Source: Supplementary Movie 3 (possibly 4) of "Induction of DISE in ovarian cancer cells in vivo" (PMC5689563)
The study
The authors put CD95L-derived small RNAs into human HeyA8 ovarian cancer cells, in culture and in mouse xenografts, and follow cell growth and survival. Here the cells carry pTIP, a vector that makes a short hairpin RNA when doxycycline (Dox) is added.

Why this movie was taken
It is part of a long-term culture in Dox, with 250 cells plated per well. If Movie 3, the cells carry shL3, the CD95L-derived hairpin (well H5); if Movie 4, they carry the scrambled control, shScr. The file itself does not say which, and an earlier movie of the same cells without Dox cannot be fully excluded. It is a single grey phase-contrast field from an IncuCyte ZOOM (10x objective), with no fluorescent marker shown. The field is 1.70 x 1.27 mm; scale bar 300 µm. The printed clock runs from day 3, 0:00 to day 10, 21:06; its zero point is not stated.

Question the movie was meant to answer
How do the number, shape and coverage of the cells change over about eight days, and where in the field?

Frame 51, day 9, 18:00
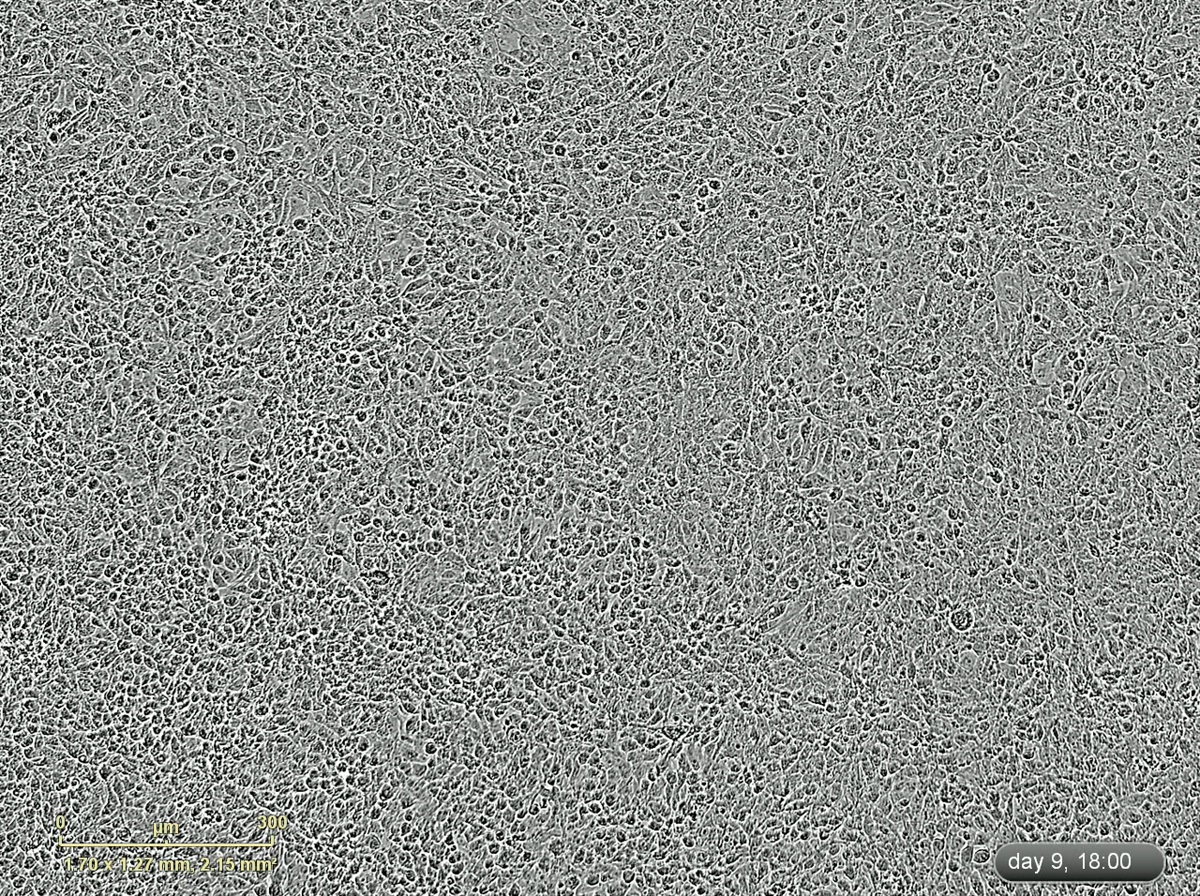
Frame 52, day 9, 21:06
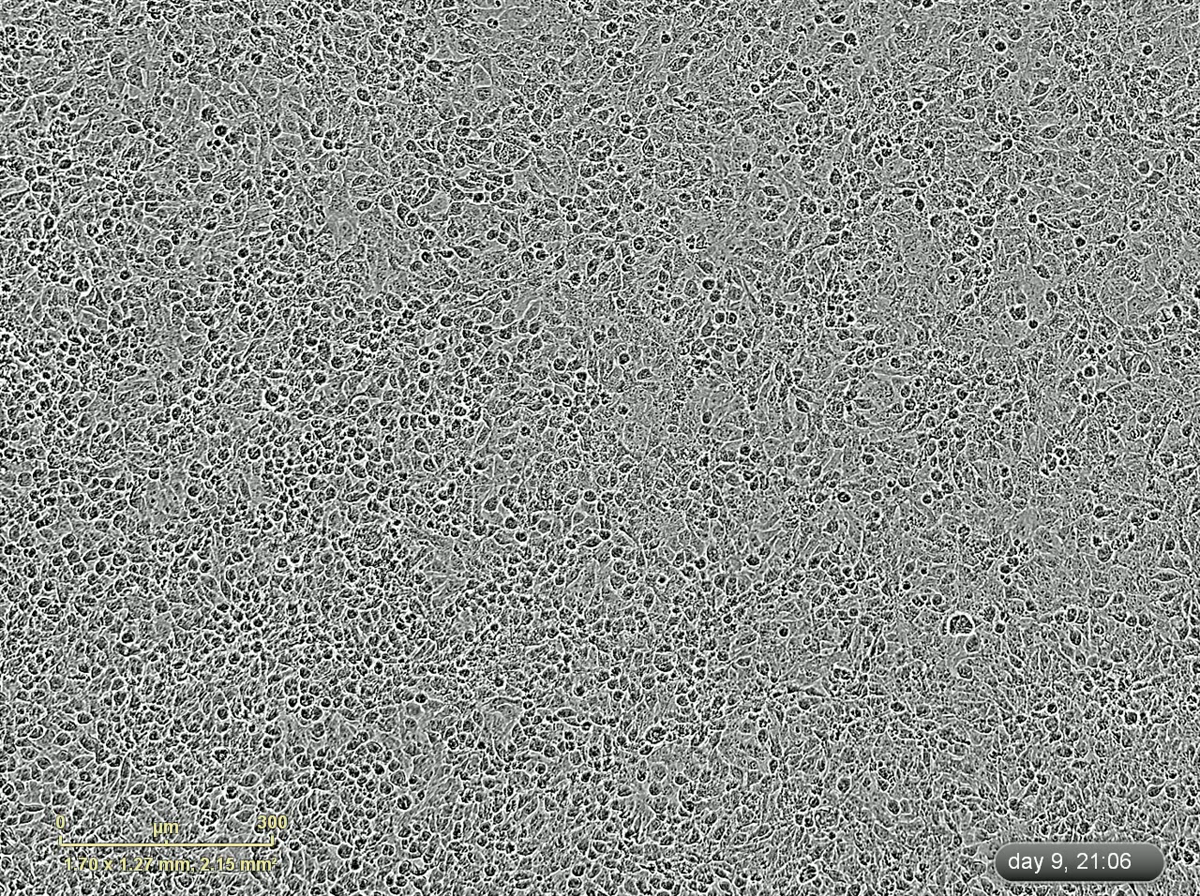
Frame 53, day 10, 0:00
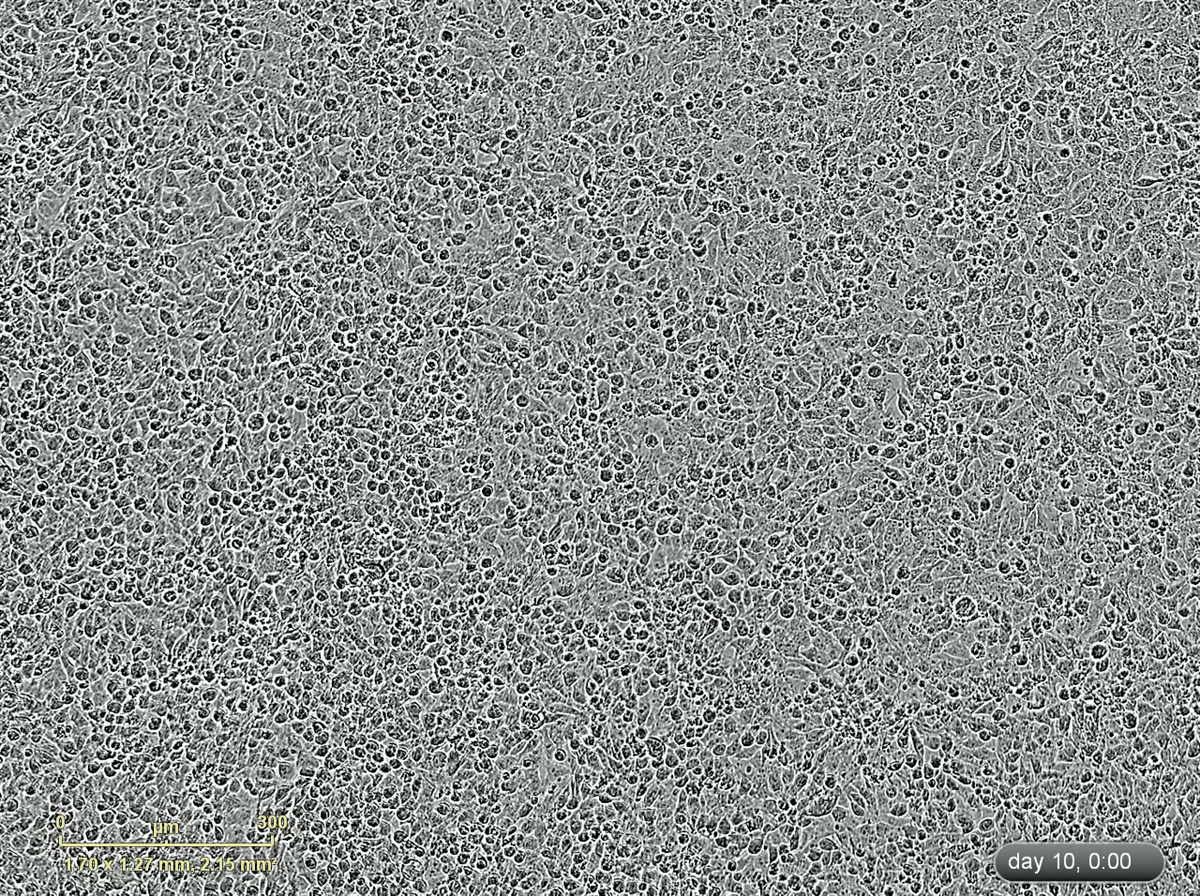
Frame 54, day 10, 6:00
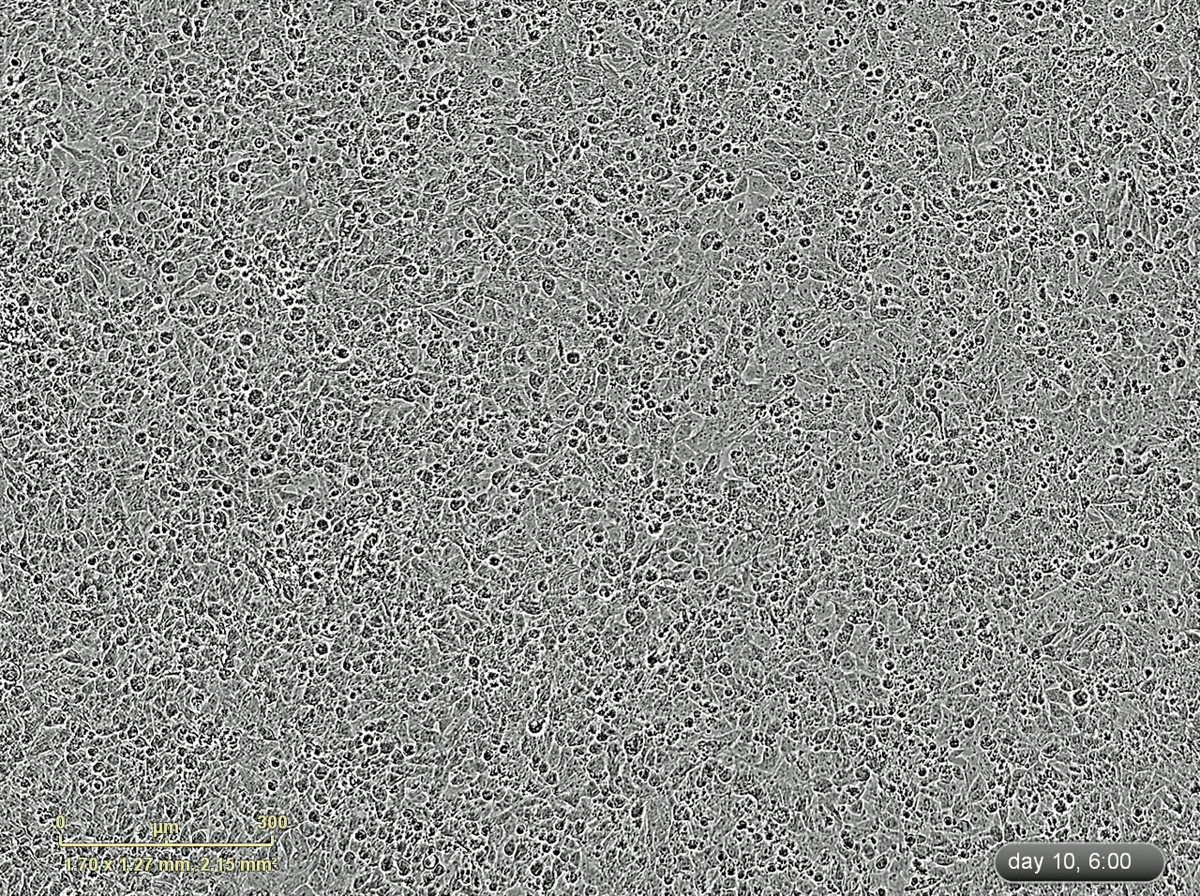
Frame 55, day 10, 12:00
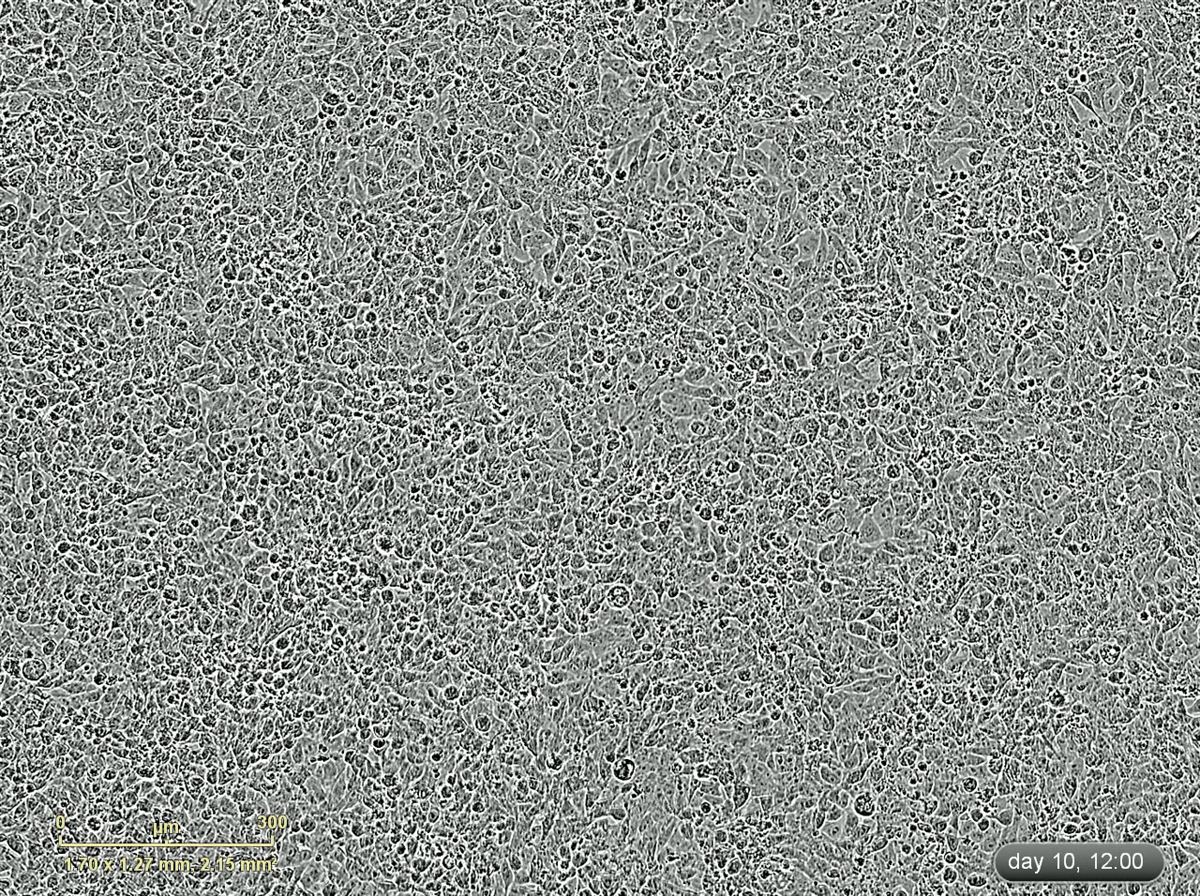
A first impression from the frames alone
Field-wide rounding starts at an off-schedule scan and then reverses without opening the sheet. Frames: between day 9, 18:00 and day 10, 0:00, separate dark round cells roughly quadruple across the field. They then decline over about 21 hours while the sheet stays confluent. The fast step falls at a scan stamped 21:06 rather than on the hour. Established: cells can contract together after a medium change, cooling, pH shift or calcium change. Inference: the reversal argues against mass death and fits a shared contractile or adhesive response in an overcrowded sheet, perhaps triggered by handling. The last scan is also stamped 21:06 and shows no second wave, so an odd time stamp alone does not explain it. A focus change could exaggerate it.

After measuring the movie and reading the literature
Brief burst of rounding in an overcrowded dish
In one overcrowded dish of control ovarian cancer cells, about twice as many cells as before looked round for a few hours and then the sheet looked as it had, but the movie cannot show whether those cells died, divided or flattened again.

First, what could not be tested. There is no viability dye, nuclear label, focus stack or feeding log, and cells cannot be followed between scans. The cause of this event is therefore open, and everything below concerns one field of one well.

The movie is almost certainly Movie 4, the scrambled-hairpin control with Dox: the file before it matches the Movie 3 legend and carries the same clock stamps. The event is thus not evidence about the CD95L-derived hairpin.

In a sheet already full for two to three days, round-cell detections go from 49 to 159 to 250 and back to 110 between day 9, 18:00 and day 10, 6:00. That overstates it. Slight blur alone creates detections, and the starting frame is a dip. With every frame matched for spatial-frequency content the rise is 2.3-2.6-fold from frame 51 and about 2-fold from frame 50. It is field-wide: 22 of 24 tiles rise and 1 falls, though all tiles share one focus. Counts had already begun to rise at day 9, 6:00, so it did not start at the 21:06 scan. That stamp recurs in Movies 1 and 3 and looks like an extra scan slot.

What became of the round cells is unclear. Small black bodies rise from frame 53 to 54 in 23 of 24 tiles, which first suggested dying fragments. But they are not clearly more common at frame 54 than at frame 51, before the rounding: 13 tiles up, 10 down. Frames 51 and 54 look similarly fine-grained, so focal plane may set this count. Round cells are not paired more than chance, weak evidence against a burst of division. No cell was seen to flatten again either, so the first reader's reversible contraction is neither shown nor excluded.

The clock-matched Movie 3 shows no rise in its confluent part, but it is less crowded. Movie 1, without Dox, also rounds when overgrown, but progressively and without recovery. Rounding in overgrown HeyA8 wells is therefore ordinary; only the pulse-like timing is unusual, and it is seen in 1 well.

My leading reading is crowding or spent-medium stress with some loss of cells (about 35%), closely followed by a focal-plane change (about 30%), then reversible rounding (20%) and division (15%). The paper's Figure 2D is already at 100% confluence by then, and the text found does not mention the episode. Multilayering with cell death past confluence is published for dental pulp cells. Low priority.

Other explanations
(1) Change of focal plane in a multilayer, on its own or as most of the effect: about 30%. For: count follows coarse/fine contrast; blur alone creates detections; frame 51 is a dip in round cells and a peak in small bodies. Against: 53 stays highest under three spectral references; fine contrast unchanged; spread cells also sharp at 53. (2) Reversible contraction and re-spreading, the first reader's view: about 20%. For: sheet stays closed and round cells fall to baseline. Against: no cell was seen to re-spread, no trigger is documented, no response in Movie 3 (less crowded). (3) Burst of division: about 15%. For: round, dark, short-lived. Against: no excess of close pairs at 53 (0.156 against 0.188 expected, 95% 0.123-0.268) or 54 (0.164 against 0.133, 0.049-0.217), a weak test at 6 h spacing; no plates resolved. (4) Handling at 21:06: unlikely as far as the stamp goes, since 21:06 also occurs in Movie 3 at the same points and in Movie 1 on days 0, 1 and 2. Handling itself is not testable.

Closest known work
Nearest opened: PMC7359624 (passages): dental pulp cells past confluence became multilayered with condensed nuclei, TUNEL-positive cells and loss of yield. Same: overconfluent multilayer in trouble. Differs: other cells, serum-free, days not hours, death actually stained, no transient rounding. Left as new: only the pulse-like timing, in one field. PMC5689563 (source, passages): not reported. PMC5655136 (passages): HeyA8 with toxic RNAs; no crowding rounding in passages seen. Not opened, abstract openings only: PMC7738540 (acidification lowers mammary carcinoma viability); PMC6131553 (serum re-stimulation of confluent keratinocytes).

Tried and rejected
Against my first reading: the claim that small dark bodies follow rounding as dying fragments was weakened by the tile test against frame 51 (13 up, 10 down), so I lowered it from about 50% to 35%. Phase correlation for plate removal was unstable in both wells, so handling is untested. Simple dark-spot counts follow general contrast growth. A normalised dark filter gave 0 in Movie 1 where dark round cells are visible: no power, not used as a negative. Pairing test for division showed no excess but is weak. The 21:06 stamp as a sign of handling was rejected.

